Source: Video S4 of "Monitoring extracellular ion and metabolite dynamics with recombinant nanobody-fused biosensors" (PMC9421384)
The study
The authors fuse FRET biosensors for potassium, pH or glucose to nanobodies, add the purified proteins to living cells so that they bind the outer cell surface, and test whether they report changes just outside the cell.

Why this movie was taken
To try the potassium sensor on signals from the cells themselves. Primary mouse hippocampal neurons express a membrane-anchored SPOT-tag (GPI-SPOT), which holds the sensor SPOT-Nb-GEPII 1.0 on their outer surface. Widefield images are shown as the pseudo-coloured FRET/CFP ratio: blue is a low ratio (low extracellular K+), red/white a high ratio (high K+). Two fields are shown side by side. The label at top left of each gives the current condition; the treatments used are a glutamate bolus and perfusion with buffer containing 0 or 100 mM K+, and the basal state is at 0 mM K+. The clock runs from 00:00 to 04:27 min, about 1 s per frame. Scale bar 10 µm.

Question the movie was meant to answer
Does the surface potassium signal change under the different conditions, how quickly, and where on the neurons?

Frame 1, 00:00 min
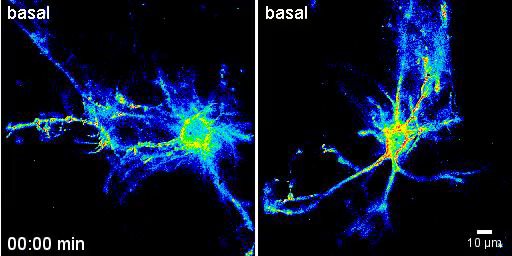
Each field holds a hippocampal neuron whose cell body sends out branching processes, and the GPI-anchored SPOT-tag holds the potassium sensor on the outer face of the membrane. In GEPII 1.0, K+ binding to a bacterial K+-binding protein brings the two fluorophores into better FRET, so the ratio reports K+ in the thin layer of fluid at the surface. Neurons keep K+ high inside with the Na+/K+-ATPase and lose it through leak and voltage-gated channels. Glutamate should open AMPA and NMDA receptors, let Na+ and Ca2+ in, depolarise the cell and drive K+ out. The experiment asks whether the sensor catches that efflux; the 0 and 100 mM K+ buffers test its range.

Both neurons are now at rest in nominally K+-free buffer, where the pump is short of external K+ and any leaked K+ should be diluted into the bath. Most of the membrane accordingly reads low, especially on thin processes. The cell bodies and some thicker dendrites read higher, more so in the right-hand neuron. This could be K+ lingering near the membrane, but uneven sensor loading, cell thickness or background in widefield could equally produce it, so each region is best compared with its own baseline.

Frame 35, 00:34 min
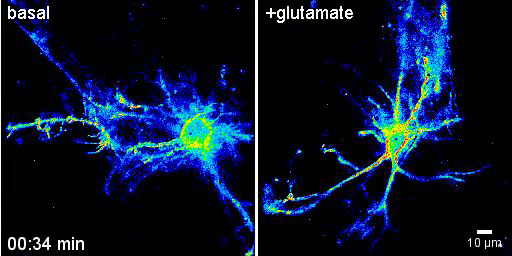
The left-hand neuron holds a nearly steady surface K+ signal for this half minute, while the right-hand cell body sags slowly, by about 7% of its displayed ratio. Its thin branches stay level, so the sag is not a wave of K+ loss along the cell; slow clearance of lingering K+ around the cell body, or drift in background or sensor, could explain it. Otherwise the spatial pattern is fixed, which fits differences in sensor loading, thickness or background, though a constant K+ leak would also look steady. No spontaneous K+ wave stands out. Single action potentials would probably be missed anyway; in other neurons a related sensor inside the cell could not resolve them (PMC11178854).

The right-hand neuron has just entered the glutamate condition, about five seconds ago, while the left remains basal. Its cell body and dendrites show no clear rise yet. Glutamate receptors open within milliseconds of binding, so a lag would more likely reflect the bolus still reaching the cell, or K+ efflux still too small to build up against dilution into the K+-free bath. It is too early to call this neuron unresponsive.

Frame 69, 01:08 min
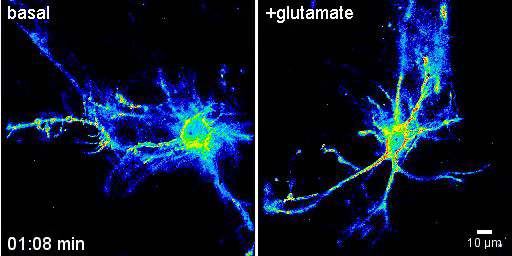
The glutamate-treated neuron now probably sits in a modest burst of K+ that its surface sensor catches across the whole cell. The ratio climbs from about 00:43, is highest around 00:51-00:57, and is back at its pre-rise level by 01:08. Cell body, dendrites and thin branches rise within a few seconds of one another. The cell body gains about 11% over its own level and the thin branches about 25%, although the latter look less striking because they start low. The untreated neuron shows no matching rise, only a slight sag that recovers, so this is more than shared drift.

The lag of about 14 s is far slower than receptor opening, which favours bolus mixing and gradual K+ build-up. Depolarisation through glutamate receptors on cell body and dendrites probably drives K+ out through voltage-gated and Ca2+-activated channels, and through the receptors themselves. Neighbouring neurons stimulated by the same bolus could add K+ to the shared fluid. The signal would fade as receptors desensitise, channels inactivate and K+ diffuses away; Na+/K+-ATPase uptake may help. Glutamate-induced swelling could contribute; a pH effect is less likely near neutral, because GEPII 1.0 is almost constant from pH 7 to 9 (PMC5681659).

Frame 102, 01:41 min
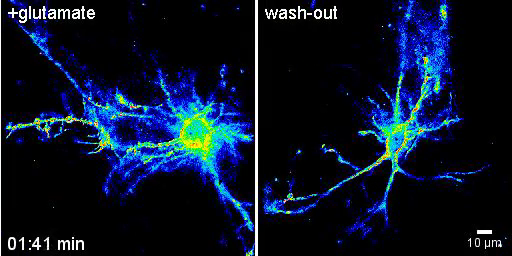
The left-hand neuron now begins its own glutamate response, and it does so along its whole length at once. Its label changes at 01:19, yet its surface K+ signal stays near baseline until about 01:36. By 01:41 the cell body has gained nearly a fifth over its own level, and the upper-left process, the descending dendrite and the fine branches have gained a similar or larger share over the same seconds. If the rise lasts, a second neuron responding only after glutamate makes drift a weaker explanation. Its lag of about 17 s again suggests slow bolus delivery or build-up of K+. The lower edge of the cell body looks most striking because it already read high. A rise this synchronous fits glutamate acting on receptors over the whole neuron, with K+ from it and probably its neighbours mixing in the same fluid, better than a release site at the cell body.

The right-hand neuron, in wash-out since 01:10, falls well below its pre-glutamate level, by nearly a fifth at the cell body and more in thin branches, then levels off from about 01:30. Resumed flow may be sweeping away K+ that leaked into still fluid at rest, so the earlier baseline may not have been K+-free; sensor drift could add to the fall.

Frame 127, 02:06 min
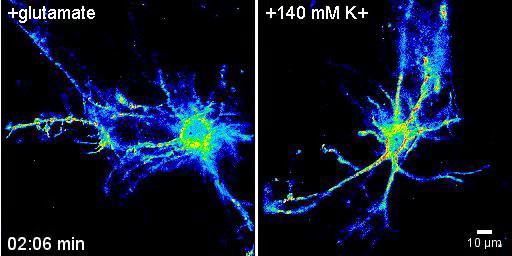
The left-hand neuron completes a transient of surface K+, which now looks like a real second response. The ratio holds a maximum from about 01:45 to 01:54, then falls steadily, and by 02:06 the cell body and the processes alike are close to their earlier level. This happens while the label still reads glutamate, so K+ release must have dropped below the rate of clearance into the K+-free bath. Receptor desensitisation, channel inactivation, dilution of the bolus or flow restarting before the label changes could each explain that. In cultured cortical neurons carrying a similar surface sensor, the bolus was given with the flow stopped, and restarting it reversed the rise (PMC8630794). Both neurons' responses last roughly 25-30 s despite different lags, which favours a shared process over drift.

The right-hand neuron stays low through wash-out, then meets high-K+ buffer (labelled 140 mM, not 100 mM) at about 02:00. From about 02:04 its cell body, dendrites and fine branches all read higher, the early part of a rise. This K+ comes mainly from the bath, so even thin processes should respond. The sensor clearly still works, so its loss is unlikely to explain the wash-out fall. High K+ should also depolarise the neuron by collapsing its K+ gradient.

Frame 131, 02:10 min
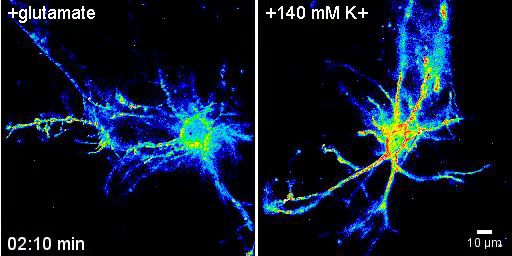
The right-hand neuron is being bathed from outside by K+, and its surface signal climbs steadily second by second with no plateau by 02:10. The cell body and thick dendrites look most striking, but thin side branches that barely registered a few seconds ago strengthen in step with them. That spread fits a bath source reaching every surface at once. Spread alone does not separate it from the glutamate response, which also reached the processes; the much larger and faster rise does. The strongest regions are largely those that read high at rest, so they probably do not mark local K+ peaks.

In other work free GEPII 1.0 half-saturates near 0.4 mM K+ and releases it within about a second (PMC5681659), while a GEPII 1.0 fusion tethered to cell surfaces needed about 3.5 mM (PMC8630794). A rise lasting many seconds therefore probably reflects slow buffer exchange, with K+ at the membrane still well short of 140 mM. Near that level the K+ gradient would almost vanish, leaving little drive for efflux.

The left-hand neuron, still in glutamate, settles slightly further with no second burst.

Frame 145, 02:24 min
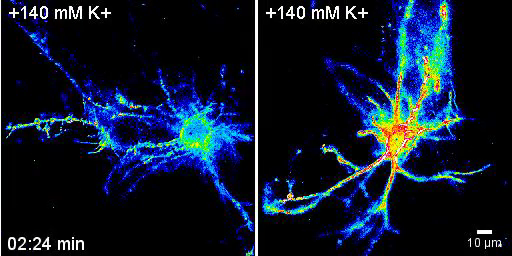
The right-hand neuron's surface sensor is approaching the top of its response to bath K+. Its climb slows: the ratio on the cell body gains about two thirds as much from 02:17 to 02:24 as in the seven seconds before, and the finer branches keep climbing with it. Slowing could mean that buffer exchange is nearly complete or that the sensor is close to saturation. Even with the lower affinity seen after tethering (PMC8630794), the sensor may flatten well before K+ reaches 140 mM, so this level cannot be read as a bath concentration. The neuron is probably held depolarised, with Na+ channels inactivated, but its outline shows no obvious swelling or beading.

The left-hand neuron enters wash-out at about 02:15, and its surface signal sinks only slightly further, which suggests that most of its glutamate-evoked K+ had already dispersed. Its label switches to high K+ by 02:24 with no clear rise yet, as expected if new buffer takes seconds to arrive.

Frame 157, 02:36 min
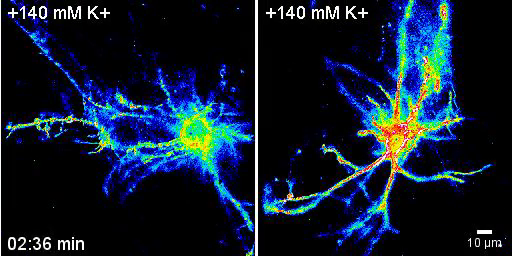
The left-hand neuron has now met the high-K+ buffer, and its surface sensor starts to climb. The ratio stays essentially flat from 02:24 to 02:34, then rises over two seconds to 02:36 on the cell body, the dendrite bases, the descending dendrite, the fine branches and the long thin process at upper left. A simultaneous rise reaching distal processes is expected when K+ arrives from the bath. The lag of about ten seconds after the label change is probably delivery time. The sensor itself is not the limit: free GEPII 1.0 lets K+ go within about a second (PMC5681659), and this neuron has gained ratio about as fast as the right-hand one did in its first seconds, so buffer exchange probably paces both. Depolarisation should begin as this K+ arrives, and may add a little efflux while a gradient remains.

The right-hand neuron creeps slightly higher, by a few per cent at the cell body and a little more in fine branches. That fits an approach to complete exchange or sensor saturation.

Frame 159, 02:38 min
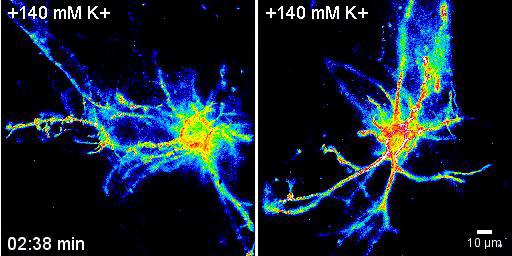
The left-hand neuron is still being flooded with bath K+, and its surface sensor climbs with each second from 02:36 to 02:38. The rise spans the cell body, the dendrite bases, the fine parallel branches and the descending dendrite together, again as expected for K+ arriving from outside and probably paced by buffer exchange.

The lower edge of the cell body again reads highest, as it did at rest and with glutamate. Since bath K+ should reach the whole surface, that edge probably reflects sensor density or membrane thickness, not a site of K+ release. Rising K+ should be depolarising the neuron and opening voltage-gated Ca2+ channels, while refuelling the Na+/K+-ATPase; none of this is visible here.

The right-hand neuron stays on its plateau, with no further rise.

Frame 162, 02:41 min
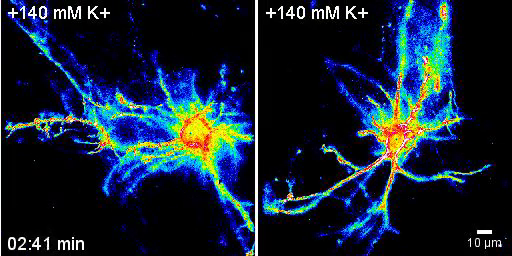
The left-hand neuron's surface sensor keeps loading with bath K+, and the ratio climbs each second to 02:41, with the smallest step perhaps the last. The cell body, dendrite bases, descending dendrite and fine parallel branches rise together, so the K+ is still arriving from outside and the sensor has not clearly levelled off.

The cell body now shows a high rim around a lower centre, strongest along the lower edge. That fits a sensor confined to the outer membrane: where the side wall is seen edge-on, more sensor contributes, while over the centre cytoplasmic autofluorescence or out-of-focus light probably dilutes the ratio. A true K+ ring is less likely, because diffusion should even out K+ over a cell body within about a second. As external K+ nears the internal level, the neuron should lose most of its drive for K+ efflux, leaving little contribution of its own.

The right-hand neuron remains on its plateau.

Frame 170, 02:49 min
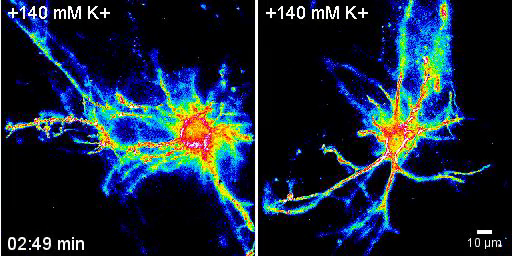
The left-hand neuron's surface sensor is still loading with K+ over the whole cell, but each second adds less. Its cell body climbs through about 02:46 and then rises only slightly to 02:49. The thin upper-left process, the fine branches and the descending dendrite climb over the same seconds by about the same share of their response, so distal membrane is not ahead of the cell body. At 14 s so far, this climb resembles the right-hand neuron's, which again favours gradual buffer exchange in both.

If exchange around thin processes were much faster than in the narrow gap beneath the cell body, the cell body should lag; no such lag shows. The whole surface therefore seems to see nearly the same fluid, and any depolarisation-driven efflux from the cell body is too small to stand out. The late slowing fits sensor approaching saturation or the last stage of exchange; the outline shows no clear swelling.

The right-hand neuron holds its raised signal steadily, with no decline.

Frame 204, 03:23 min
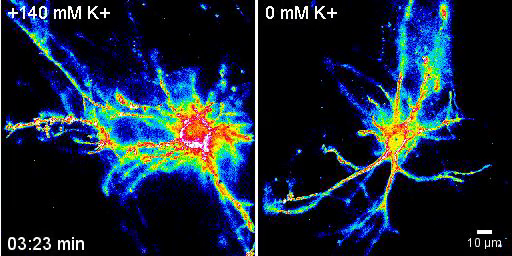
The right-hand neuron begins to lose K+ from its surface as K+-free buffer arrives, while the left-hand neuron reaches its maximum. On the right, the label changes at about 03:09, and by 03:23 the signal has given back about 15% of its high-K+ rise, with thin branches losing as large a share as the cell body. A GEPII 1.0 fusion tethered to cell surfaces half-saturated near 3.5 mM (PMC8630794). If this one is similar, buffer starting at 140 mM must be diluted about fortyfold before half the sensor unloads, so a slow early fall is expected. The neuron should repolarise as its K+ gradient returns.

The left-hand neuron's signal creeps upward by a further 13-20% of its rise and flattens from about 03:15. The creep runs through the thin processes as much as the cell body, so swelling or trapped K+ confined to the cell body explains it poorly. The last part of buffer exchange, read by a tethered sensor that is not quite saturated, fits better: on HEK cells in the same study the surface signal still rises between 30 and 100 mM K+. A slow pH shift or drift could contribute.

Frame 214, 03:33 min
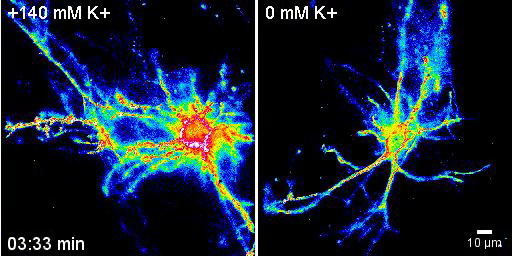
The right-hand neuron's surface sensor is now unloading K+ in earnest as K+-free buffer replaces the bath. The ratio falls steadily from 03:23 to 03:33, by which time only about 60% of the high-K+ rise remains, and the fine distal branches have lost as large a share as the cell body and thick dendrites. A fall this steep after a flat plateau makes bleaching or drift alone unlikely. The gradual course, still running more than 20 s after the label change, probably tracks dilution: the sensor gives up K+ only once the surface layer falls to a few millimolar. Leak from the repolarising neuron, whose outward K+ gradient is returning, evidently cannot hold surface K+ up against the flow. The Na+/K+-ATPase may take up some of what remains, until it runs short of external K+.

The left-hand neuron, still labelled high K+, has passed its maximum. From about 03:28 its signal slips over cell body and thin processes alike, and nearly a tenth of the rise is gone by 03:33. A loss this even suggests that K+-free buffer may already be arriving ahead of the label, although drift is possible.

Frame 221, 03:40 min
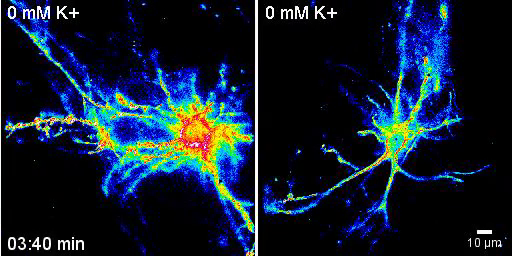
The right-hand neuron keeps giving up surface K+ to the K+-free flow, second by second, about half a minute after its switch. This is the steepest part of its fall: from 03:33 to 03:40 the remaining signal drops from about 60% to a third of the high-K+ rise. Cell body, main dendrites and distal branches fall together, with the thin branches if anything slightly ahead. The surface fluid is therefore probably passing through the few-millimolar range in which the tethered sensor responds most. K+ leaking from the repolarising neuron does not hold the signal up anywhere.

The left-hand neuron is labelled wash-out from about 03:38, but its fall began about ten seconds earlier. By 03:40 about a fifth of its rise is gone, on the cell-body rim and centre and on the distal processes alike. K+-free buffer probably reached it before the label changed. The matching fall in thin processes argues against a local swelling or pH effect at the cell body.

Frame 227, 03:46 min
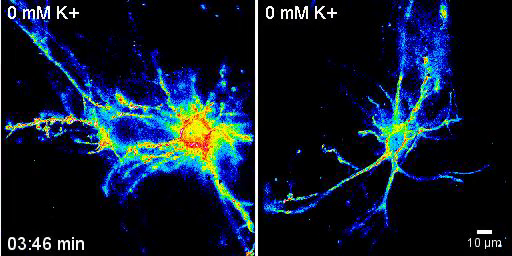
The left-hand neuron is now clearly losing surface K+ to the K+-free flow over its whole surface. By 03:46 about a third of the high-K+ rise has gone. The cell-body centre falls, the rim and lower edge lose their highest values, and the descending dendrite, fine branches and upper-left process weaken by the same share. The common time course points to dilution of the bathing fluid, not to reversal of swelling or a pH shift at the cell body.

The fall has been running for nearly 20 s, although the label changed only eight seconds ago. Its slow start is what a sensor near the top of its range should show: in other work a tethered GEPII 1.0 fusion half-saturated at about 3.5 mM (PMC8630794), so much of the K+ must leave before the ratio drops far. K+ efflux should resume as the neuron repolarises, but it evidently does not offset dilution.

The right-hand neuron still falls over cell body and branches, from about a third to under a fifth of its rise, and its unloading is beginning to slow.

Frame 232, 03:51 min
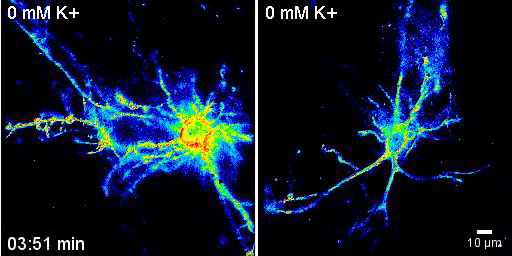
The left-hand neuron keeps losing surface K+ as K+-free buffer dilutes the layer around it, and no floor has been reached. Its sensor signal falls with every second and by 03:51 about half of the high-K+ rise is gone. The centre of the cell body drops plainly, the lower edge and the root of the descending dendrite lose their highest values, and the dendrites, fine parallel branches and upper-left process fall by about the same share. A loss shared over the whole neuron favours bath wash-out over a swelling or pH change confined to the cell body. The rim that still reads high probably marks dense, edge-on sensor rather than trapped K+. The neuron should be repolarising as its outward K+ gradient rebuilds, but any leak it adds is too small to stop the decline.

The right-hand neuron falls only slightly, about 40 s after its own switch, to about a tenth of its rise, so its sensor is probably close to unloaded, with leak and dilution near balance.

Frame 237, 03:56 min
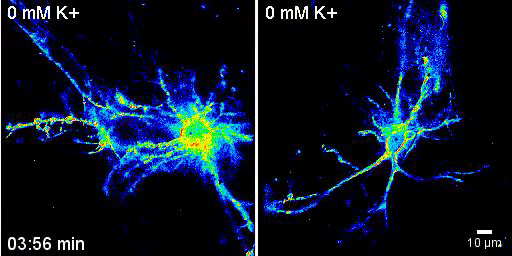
The left-hand neuron is now losing K+ from its surface layer at close to its fastest rate, with no floor yet. From 03:51 to 03:56 the remaining signal drops from about half to about a third of the high-K+ rise. The cell-body rim fades with the rest: its left side thins, and the lower edge and the root of the descending dendrite lose most of their highest values. The centre, parallel branches and distal left processes fall over the same seconds by a similar share. The rim therefore carries sensor that follows K+ like the rest of the membrane. A gradual, cell-wide fall fits continuing dilution better than local swelling or pH, with the surface fluid probably in the few-millimolar range where the tethered sensor responds most. As K+ becomes scarce, the Na+/K+-ATPase probably slows, leaving flow and diffusion to do most of the clearing.

The right-hand neuron shows little further change, which supports the view that it is near its wash-out baseline.

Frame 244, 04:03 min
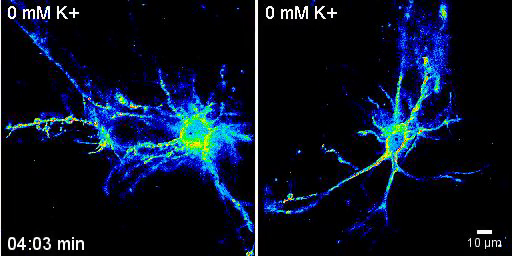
The left-hand neuron's surface sensor is now mostly unloaded, as K+-free flow carries K+ near the membrane out of the range where the sensor holds it. From 03:56 to 04:03 the remaining signal falls from about a third to an eighth of the high-K+ rise. The cell-body centre drops to a lower ratio, the rim thins, and the lower edge loses its last highest values. The descending dendrite, the fine branches and the distal left processes fade over the same seconds, slightly ahead of the cell body. The drop per second is beginning to shrink, as expected when little bound K+ is left.

Thin processes, with fluid close on every side, should clear at least as fast as the cell body, and their small lead fits that. The difference is slight, so little K+ seems to be trapped beneath the cell body. Any leak from the repolarising neuron remains too weak to offset the flow.

The right-hand neuron stays essentially steady, consistent with being near its wash-out baseline.

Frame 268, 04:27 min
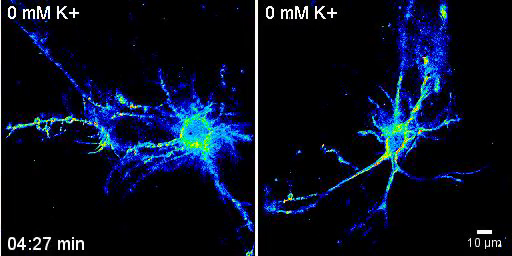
The left-hand neuron finishes giving up its bath-derived surface K+, and its sensor settles to a floor. Cell body and processes alike slow from about 04:06, have lost all but a few per cent of their high-K+ rise by 04:11-04:15, then only creep lower to 04:27, roughly 50 s into the labelled wash-out. The slowing suggests that GEPII 1.0 is nearly unloaded, with surface K+ set by a small balance between leak and dilution. The thin rim and lower edge that remain high probably reflect uneven sensor or background, as at rest, although a little K+ trapped under the cell body is possible.

The right-hand neuron sags only slightly, so both have now followed a rise and fall with bath K+. Both cell bodies end close to where they stood just before high K+, but below their readings at 00:00, by about a fifth on the left and a third on the right. The high-K+ response therefore reversed, which argues against bleaching or lasting damage as the main cause of its decline, while most of the long-term loss came earlier. The neurons should be repolarised or nearly so, with the Na+/K+-ATPase again short of external K+; neither is visible here. The glutamate signals remain the smaller responses, shared by cell body and processes, and plausibly K+ efflux.

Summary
Neurons hold K+ high inside with the Na+/K+-ATPase and release it through channels, and GEPII 1.0 tethered to their outer membrane reports K+ in the adjoining fluid. In K+-free buffer both neurons kept an uneven pattern, with higher ratios at cell bodies and thick dendrites, over a slowly sinking baseline. After glutamate, the right-hand neuron showed a small rise (about 00:43-01:08) and the left-hand neuron a similar one (about 01:36-02:06), both shared by cell body, dendrites and thin processes. Depolarisation through glutamate receptors, driving K+ out, is the probable cause.

High-K+ buffer then raised the signal five to ten times more: on the right from about 02:04, nearly complete by 02:24, and on the left from about 02:35, mostly complete by 02:53 and creeping up until about 03:15. K+-free buffer reversed this, on the right mainly from 03:13 to 03:54 and on the left from about 03:28 to 04:06. Depolarisation and pump activity are inferred, not seen.

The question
The movie answers this partly. It clearly shows that the surface signal follows bath K+ reversibly: compare basal 00:00 with the high-K+ frames at 02:10 (right) and 02:41 (both), then 03:46 (right) and 04:27 (both) after wash-out. Rises begin about 5-17 s after the labels switch, but the left-hand wash-out falls start ahead of their labels, the last by about ten seconds, so label times are approximate. Half of each K+ rise takes about 5 s and the whole change tens of seconds, probably paced by buffer exchange. Cell bodies and thick dendrites look strongest, yet thin processes rise and fall in step with them and by at least as large a fraction of their own level.

Glutamate responses reach only about 10-22% of the later high-K+ rise, lag by about 14-17 s and last roughly 25-30 s. On the left the cell body responds somewhat more than the processes on this measure; on the right they are similar. Two neurons and no vehicle control leave K+ efflux plausible, not proven. The labels read 140 mM, not 100 mM.

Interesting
1. The glutamate signal fades while both labels still read glutamate. Receptor desensitisation, channel inactivation, bolus dilution or flow restarting before the label could end it. In cortical neurons with a similar sensor, the bolus was given with flow stopped and the rise was reversed by restarting it (PMC8630794). I am fairly sure of the fade, unsure of its cause. Test with a recorded flow trace, continuous glutamate perfusion, AMPA/NMDA receptor blockers, cyclothiazide and a vehicle bolus.

2. Both cell bodies end below their starting ratio (00:00 versus 04:27), by about a fifth on the left and a third on the right, and most of this loss precedes high K+. Resting K+ leak may have lingered in still fluid until flow removed it, or the sensor bleached or drifted. Confidence in the drop is high, in its cause low. Test by starting flow without changing K+, alongside a K+-insensitive sensor.

3. The glutamate rise starts within a few seconds of itself everywhere on each neuron, thin processes included. Either K+ leaves the whole membrane at once, or K+ from many stimulated cells in the dish fills the shared fluid. Confidence in the synchrony is moderate to high, in the source low. Test by puffing glutamate onto one dendrite, and by fixing the sensor to bare glass beside the neuron.

